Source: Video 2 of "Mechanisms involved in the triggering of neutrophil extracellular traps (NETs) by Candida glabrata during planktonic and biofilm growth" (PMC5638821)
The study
The authors co-culture human blood neutrophils with the yeast Candida glabrata, grown either as free (planktonic) cells or as biofilm, and test how the neutrophils respond.

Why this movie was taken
It covers a later stage of the co-culture; another movie covers the first hour or so. Neutrophils from donor blood were labelled with Calcein AM (green, kept by viable cells) and added to unlabelled planktonic C. glabrata, a small yeast that does not form hyphae, visible in brightfield. No inhibitor is mentioned. Propidium iodide (red), which stains free DNA and is excluded by viable cells, was added before imaging. Single panel: brightfield merged with green and red fluorescence, 20x objective, one image per minute, starting after 2 h 30 min of co-culture. The file has 31 frames, which fits the stated 2.5-3 h window, although the legend also says 1 h. No clock or scale bar is visible in the two frames supplied.

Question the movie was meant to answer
What do the neutrophils and the yeast do at this later stage, and where and when does each dye signal appear, change or move?

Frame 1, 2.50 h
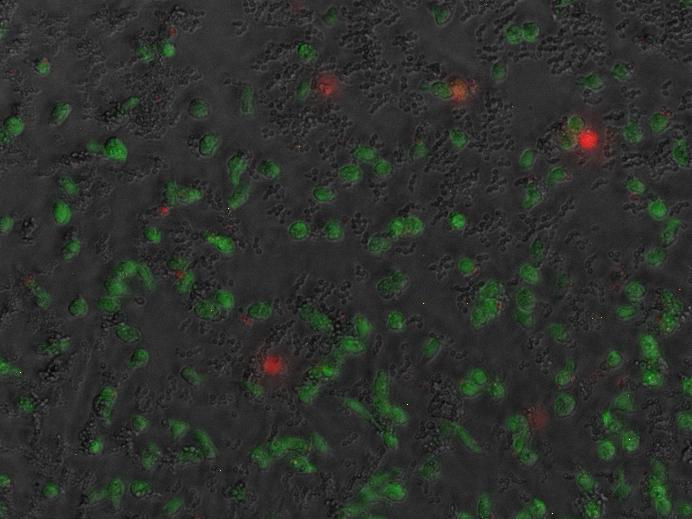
Human neutrophils are hunting Candida glabrata here, and two and a half hours in most of them are still alive. A neutrophil normally senses yeast wall glucans and opsonins, crawls by pushing out an actin-rich front, and engulfs yeast into phagosomes, where oxidants and granule proteins attack them. It can also release its chromatin as neutrophil extracellular traps (NETs), usually at the cost of its membrane. Calcein is trapped in cells with active esterases and an intact membrane, while propidium iodide marks DNA exposed by membrane failure or release, so the movie can follow the shift between these fates.

Well over a hundred neutrophils retain calcein. Some are rounded, but many are elongated or bent, as in crawling cells, and several are packed together, perhaps gathered by chemoattractants from their neighbours. Dark, yeast-sized grains within or against some cells suggest uptake, though yeast lying above or below would look similar. Plenty of yeast remain outside, as small ovals in clumps without hyphae, and the bare ground between them may have been grazed clear. Only about five neutrophil-sized bodies carry propidium iodide; their hazy outlines fit dead cells with swollen or spilled chromatin, but also out-of-focus ones. Smaller propidium iodide spots beside living neutrophils are probably killed yeast or DNA debris.

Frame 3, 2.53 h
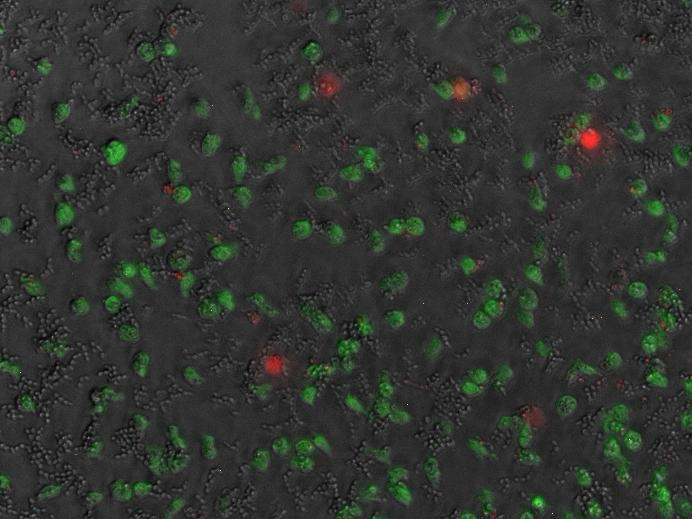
The living neutrophils are crawling and rearranging on a scale of minutes, so most still have a working actin cytoskeleton two and a half hours into the encounter. The curved chain left of centre and the arc near the lower edge have loosened into shorter, rounder cells, and an elongated cell beside a yeast clump has contracted while another has stretched out. Such cycles of extension and retraction are typical of amoeboid searching. One propidium iodide-positive clump, beside a pair of neutrophils left of centre, has already moved about one cell diameter with them, so it is probably attached to one. Many calcein-filled bodies now show dark, calcein-excluding grains, which fits phagosomes holding yeast, although sharper focus makes both these and the outside yeast easier to see.

No neutrophil clearly switched from calcein to propidium iodide. The large propidium iodide bodies all look brighter, the dimmest most, but the image is brightening and sharpening too, so dye uptake cannot be separated from focus yet. A faint propidium iodide thread near a central yeast clump could be extracellular DNA, stained yeast in a row, or something that has just come into focus.

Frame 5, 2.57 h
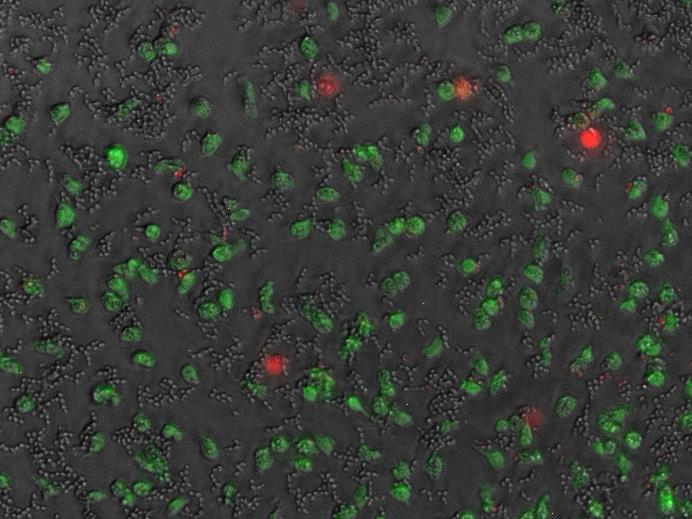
Living neutrophils are still probing, and at least one seems to be handling propidium iodide-positive material. Between two neutrophils left of centre, a propidium iodide-positive clump has moved about one more cell diameter, from beside a cell that stayed put to the end of its neighbour, which flattened out alongside it. Adhesion to the moving cell probably dragged it. The authors' companion movie marks this clump as propidium iodide-labelled C. glabrata, so the load is a small group of yeast, either dead or coated with DNA. Another neutrophil, above the central dead cell and beside a second such yeast group, rounded up and then stretched out again along a new axis, so its shape cycle takes only a couple of minutes. The left-hand chain has closed up again, suggesting its contacts are transient.

A few calcein-positive neutrophils now carry propidium iodide grains, including one near the left edge. The grains could be dead yeast or DNA on the surface or engulfed. Because intact membranes exclude propidium iodide, engulfed targets were probably stained before uptake.

The large propidium iodide bodies brighten slightly as the focus settles, and no living neutrophil visibly dies.

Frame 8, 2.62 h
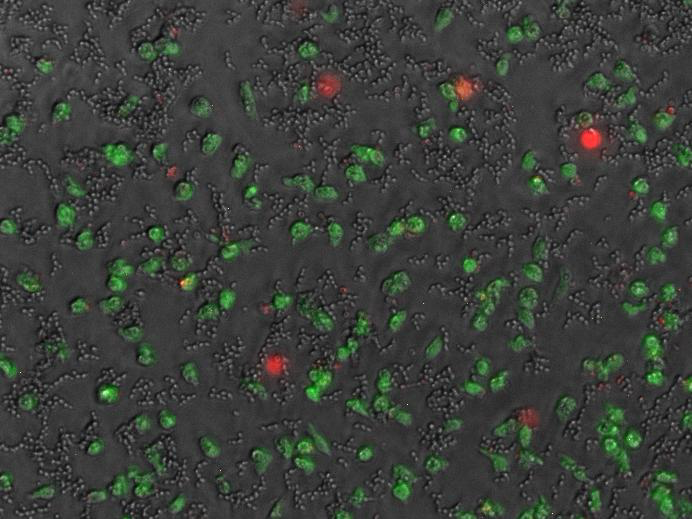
Some living neutrophils now seem to be taking hold of propidium iodide-positive yeast groups, while others tug them along. Left of centre, a neutrophil that had a stained clump on its edge has rounded up against it, and the clump now overlaps its calcein. That fits a phagocytic cup closing around dead or DNA-coated yeast, though one lying over the other would look the same. Just above the central dead cell, a neutrophil rounded up, spread and contracted again, and its yeast group travelled about half a cell diameter with it, staying against its edge throughout. That looks like a steady attachment, perhaps a short tether.

The clump described earlier as dragged by a flattened neighbour now sits apart, and that cell has rounded and moved away. The attachment may have broken, or a thread too thin to see may still join them.

Brief calcein brightening in rounding cells probably reflects a thicker cytoplasm, since they stay labelled. The dimmer large propidium iodide bodies gain about a fifth to a quarter in signal, clearly more than the brightest one, so they may still be taking up dye. One of them also carries calcein signal as strong as a living cell's, which fits either a leaky neutrophil still holding calcein or a living cell stacked over a dead one. No clear conversion is seen.

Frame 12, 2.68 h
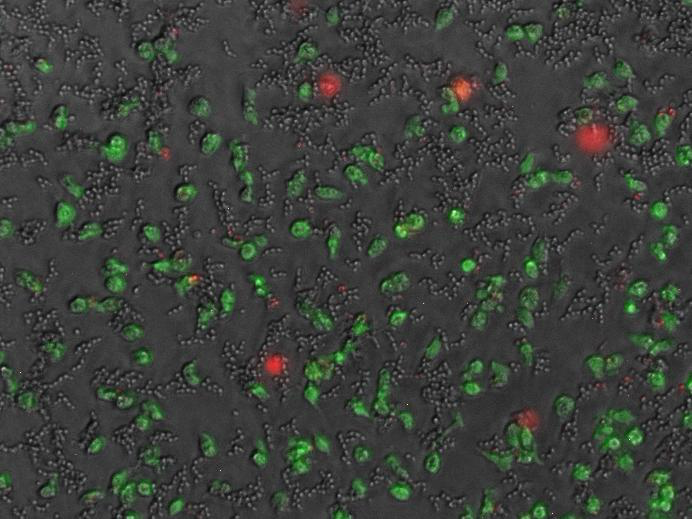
The clearest event is a sudden expansion of chromatin in the brightest propidium iodide body, at upper right. Between 2.62 and 2.63 h its compact DNA mass became about 1.4 times as wide, paler and soft-edged, while its total propidium iodide signal rose by less than a tenth; it has since widened a little further. The same DNA therefore spread out. The neutrophil was already permeable, so its condensed chromatin more likely burst a remaining constraint. In chemically triggered NETosis, swelling chromatin is held by the membrane until this ruptures (PMC6138659), so a late step of NET release would fit, as would nuclear lysis after another death. No filaments are visible to separate these. Lifting out of focus is possible, but the other dead cells stayed equally sharp.

At upper left, the yeast group that sat apart at 2.62 h has followed its earlier carrier by more than a cell diameter across a visible gap, so an unseen tether probably still joins them. The neutrophil left of centre that seemed to enclose a stained clump now stretches away, with the clump at its opposite edge, which weakens my phagocytic-cup reading. The dimmer dead bodies keep gaining propidium iodide. No calcein-positive neutrophil clearly dies.

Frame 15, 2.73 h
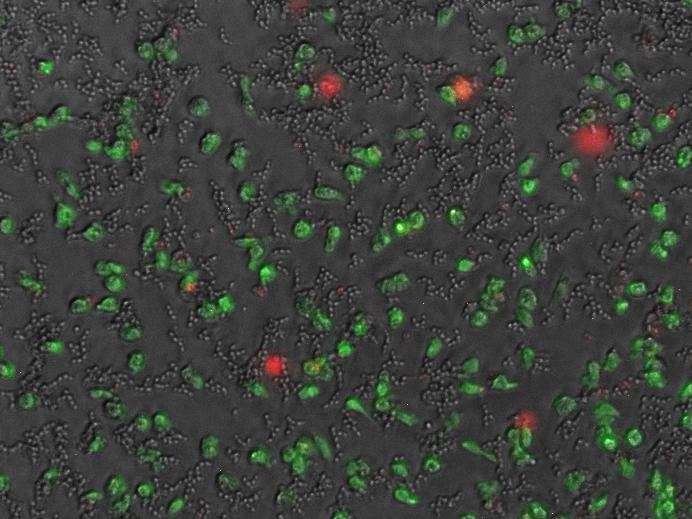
Living neutrophils are still hauling propidium iodide-positive yeast, and the clearest case is at upper left. There the neutrophil that has trailed its yeast group since the first minutes moved away from a yeast strip to join a brightly calcein-filled neighbour. The group followed by roughly one and a half cell diameters, mostly after 2.70 h, so the link holds while the cell changes course. The cells now form a small cluster, which could be local recruitment or chance contact. Above the central dead cell, the second carrier also pulled its yeast group about one cell diameter.

Other loads are handled differently. A neutrophil that overlapped stained grains at 2.68 h contracted and then stretched away, leaving them at its rear, so they were more likely beneath or on it than inside a phagosome. The neutrophil left of centre has swapped sides with its clump, which moved much less than a cell diameter; crawling over it now seems likelier than engulfment.

The expanded chromatin at upper right stays large and soft-edged, which supports a lasting spread. The dimmer dead bodies still gain propidium iodide while the central one has levelled off, so the rise is not a general brightening of the image. No calcein-positive neutrophil visibly converts.

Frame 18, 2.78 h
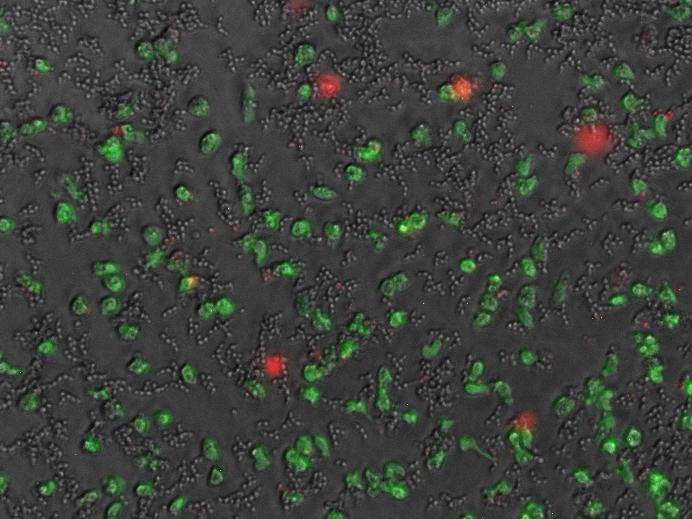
One living neutrophil may be engulfing stained prey, the best candidate for phagocytosis since my earlier cup reading failed. Left of centre, the neutrophil that left stained grains at its rear by 2.73 h has come back to them: it rounded against the propidium iodide-rimmed body by 2.75 h, spread irregularly over it by 2.77 h, then became compact with stained grains inside its calcein outline. Contact, spreading and retraction would fit actin-driven uptake of dead or DNA-coated yeast, although the cell could simply lie on top again.

Elsewhere neutrophils still push and drag their loads. The yeast group hauled into the upper-left cluster moved about one cell diameter, passing over or under one neutrophil to its far side, so it is still outside or loosely held. Above the central dead cell, the second carrier pulled its group another cell diameter. The side-swapping neutrophil crossed its clump again, strengthening the crawling-over explanation.

The expanded chromatin and the central dead body are steady, but the dimmer dead bodies gain up to a tenth more propidium iodide. A stained spot newly overlaps a calcein-positive cell at the right edge, but retained calcein argues against its death; attached yeast or debris is likelier.

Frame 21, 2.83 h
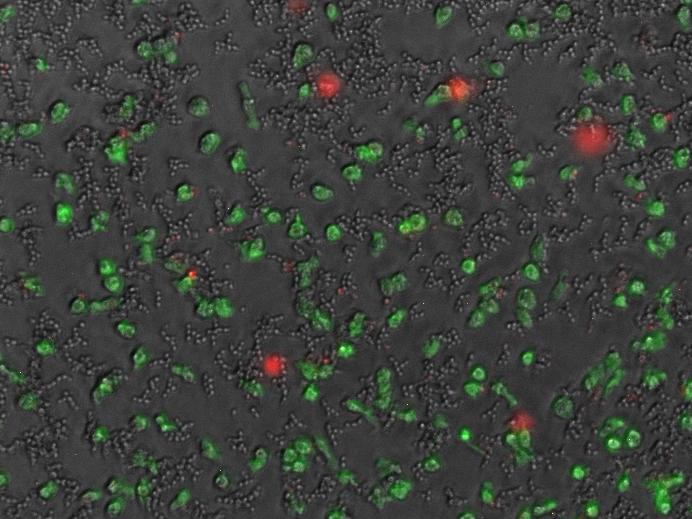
Neutrophils are still cycling between stretching and contracting, and one at lower right shows how fast contraction can be. It trailed a long tail through 2.82 h, then within a minute its body shrank into a small, bright sphere with a thin strand still attached. Myosin-driven contraction against an anchored uropod would explain this, and the brighter calcein would come from a thicker body. Early death shrinkage is possible, but no propidium iodide has entered.

Contacts turn over as quickly: near the right side, a cluster strung out into a chain at 2.80 h, then split, leaving elongated cells side by side above and rounded cells below.

My engulfment candidate left of centre now has its stained grains at its outer edge, so they were probably on or under the cell. The side-swapping neutrophil has likewise uncovered its clump.

The large propidium iodide bodies persist, the expanded chromatin included, and no calcein-positive neutrophil visibly converts.

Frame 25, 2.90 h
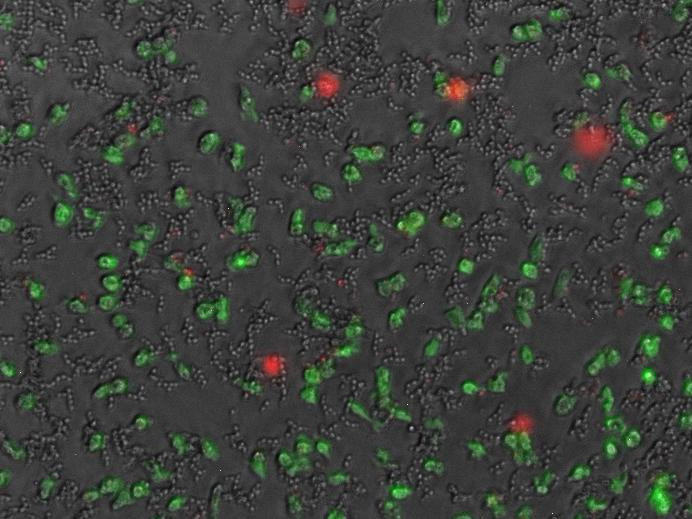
The small, bright neutrophil at lower right was contracting, not dying. It kept its tail through 2.85 h, drew most of it in by 2.87 h, then spread into an irregular crawling shape with ordinary calcein brightness and no propidium iodide. This argues against my early-death alternative and fits a stuck uropod that finally let go. Another neutrophil, near the right side, condensed into a similar bright sphere by 2.88 h and has not yet re-spread, so its fate is open.

Near the middle, the neutrophil that carried its propidium iodide-positive yeast group away from the central dead cell has hauled it about two more cell diameters in four minutes, the longest haul so far. The group trails at the cell's edge through several shape changes, which fits a lasting tether rather than chance contact.

Contacts turn over because individual cells leave one group for another. One of the side-by-side neutrophils left its partners by 2.88 h and stretched down to the cluster below. Farther left, another left its neighbour and crawled about three cell diameters to a separate group, roughly 10 µm per minute if it is normal-sized. Attraction between neutrophils could guide them, but random crawling would also do this.

The large propidium iodide bodies persist; no living neutrophil visibly converts.

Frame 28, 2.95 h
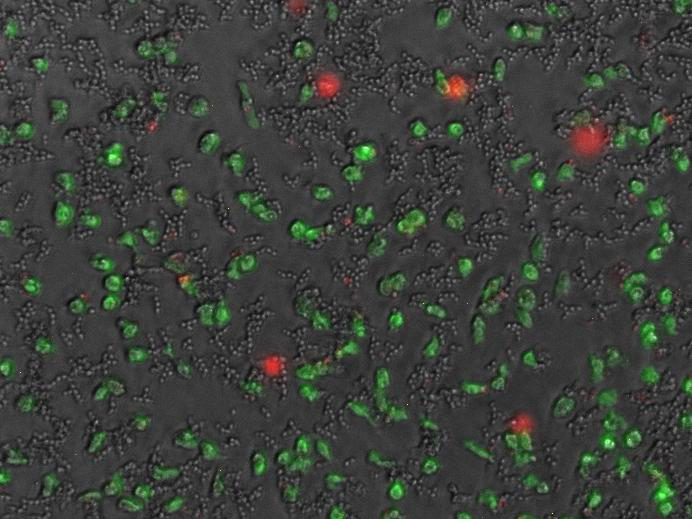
Living neutrophils are still recovering from contraction and hauling stained yeast around. The small bright sphere left open at 2.90 h, near the right side, dimmed and loosened from 2.93 h and is now an irregular cell with ordinary calcein brightness and no propidium iodide. Like the tailed cell before it, it was contracting, not dying.

Just above the middle, the neutrophil that has been towing its yeast group from beside the central dead cell rounded up and moved away, and the group followed by about two cell diameters, mostly in the first minute. It passed close to other neutrophils without being handed over, so the attachment is specific to this carrier. In the upper-left cluster, a neutrophil moved off and the stained yeast group shifted about a cell diameter after it, then fell behind among unstained yeast, so this link is weaker or has broken.

Farther down on the left, grains at one neutrophil's edge now overlap its calcein. Uptake is possible, but the side-swapping neutrophil has just covered and uncovered its own clump again, so I would not call this phagocytosis yet.

The large propidium iodide bodies persist, the dimmest still brightening slightly, and no living neutrophil visibly converts.

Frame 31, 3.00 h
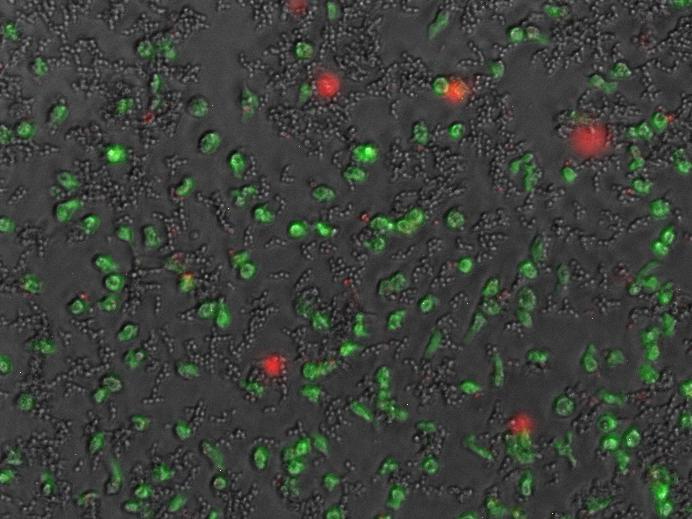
Living neutrophils are still meeting, clustering and reshaping at three hours. Below the expanded chromatin, a bright, rounded neutrophil spread into two lobes by 2.97 h, or uncovered a second cell, and joined its elongated neighbour by 2.98 h. The group then stretched into a branched chain. Local attractants could draw them together, but random crawling would also do this. Another neutrophil rounded up beside a dead cell without taking up propidium iodide.

Just above the middle, the towing neutrophil reached toward a neighbouring group and then contracted, and its yeast group followed by about one cell diameter. Since 2.50 h this one neutrophil has carried the same group roughly nine cell diameters from its start beside the central dead cell without visibly engulfing it, so the surface link is loose but durable. On the left, a neutrophil that overlapped stained grains now curves away with them at its edge, so clear phagocytosis of stained material remains unproven.

The large propidium iodide bodies persist, and the dimmer ones are far brighter than half an hour ago. No neutrophil visibly converted, though one upper body has shown both dyes throughout. Most neutrophils therefore stay viable and motile, with abundant yeast still outside them; NET release could involve the few dead cells and the stained yeast groups, but is not resolved.

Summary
Human neutrophils find yeast by receptor sensing, crawl with actin and myosin, and can kill by phagocytosis or by releasing chromatin as NETs, usually dying as they do so. From 2.50 to 3.00 h, well over a hundred neutrophils kept calcein, so most stayed viable. They continually stretched, contracted and exchanged neighbours; one crawled about three cell diameters by 2.90 h. Two condensed into small bright spheres (2.83 and 2.88 h) and re-spread within minutes without taking up propidium iodide, so they were contracting, not dying. Living neutrophils towed small propidium iodide-positive yeast groups: one carried its group about nine cell diameters from 2.50 to 3.00 h, another hauled one across the upper left, notably by 2.73 h. Apparent uptake at 2.62 and 2.78 h came undone. About half a dozen large propidium iodide bodies, probably neutrophils already dead or leaky by 2.50 h, persisted. In the brightest, chromatin abruptly expanded between 2.62 and 2.63 h and stayed spread to 3.00 h; the dimmer ones steadily gained propidium iodide, by about half to twofold after 2.62 h. Abundant C. glabrata remained outside neutrophils as ovals without hyphae, and no obvious clearance occurred in half an hour.

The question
The movie answers this partly. It clearly shows that most neutrophils remain calcein-positive and motile, while propidium iodide marks a few neutrophil-sized bodies and small yeast groups, some of which move with living neutrophils (2.50, 2.73 and 3.00 h). The authors' companion movie identifies two of the hauled groups as propidium iodide-labelled C. glabrata. No neutrophil visibly switches from calcein to propidium iodide, though one upper body shows both throughout, either a leaky cell or two stacked cells. The free-DNA signal changes in two ways: the expansion at 2.62-2.63 h and the slow brightening of the dimmer dead bodies. NET release is possible but unproven, because no filaments are resolved and propidium iodide stains any exposed DNA. With C. albicans, NET strands wrap groups of yeast (PMC5021349), whereas another group detected no NETs with its C. glabrata isolates (PMC6616947). Dark grains inside neutrophils suggest ingested yeast, but a single focal plane cannot confirm uptake. Yeast killing cannot be judged, nor how the large bodies died.

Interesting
First, chromatin became about 1.4 times as wide within a minute in an already permeable neutrophil, with little change in total signal. This could be late NET release or rupture of a dead nucleus. I am fairly sure of the expansion, unsure of its cause. Faster confocal imaging with citrullinated histone and elastase staining, with and without NET inhibitors, would help.

Second, living neutrophils haul stained yeast groups for long distances, sometimes across a visible gap, without clearly engulfing them. The movement is convincing; a tether of DNA or membrane is a guess. Pre-labelled yeast, DNase and confocal sections would separate tethering, surface attachment and uptake.

Third, the dimmer dead bodies kept gaining propidium iodide while the central one levelled off. Slow membrane failure, loosening chromatin or late dye equilibration could each explain it. I am fairly sure of the rise. The dimmest, at lower right, also shifted nearly one cell diameter toward a persistent group of living neutrophils, about half of it by 2.62 h and most by 2.83 h, perhaps tugged by them. Tracking many dead cells with dye added earlier, with and without an actin inhibitor, would test both.

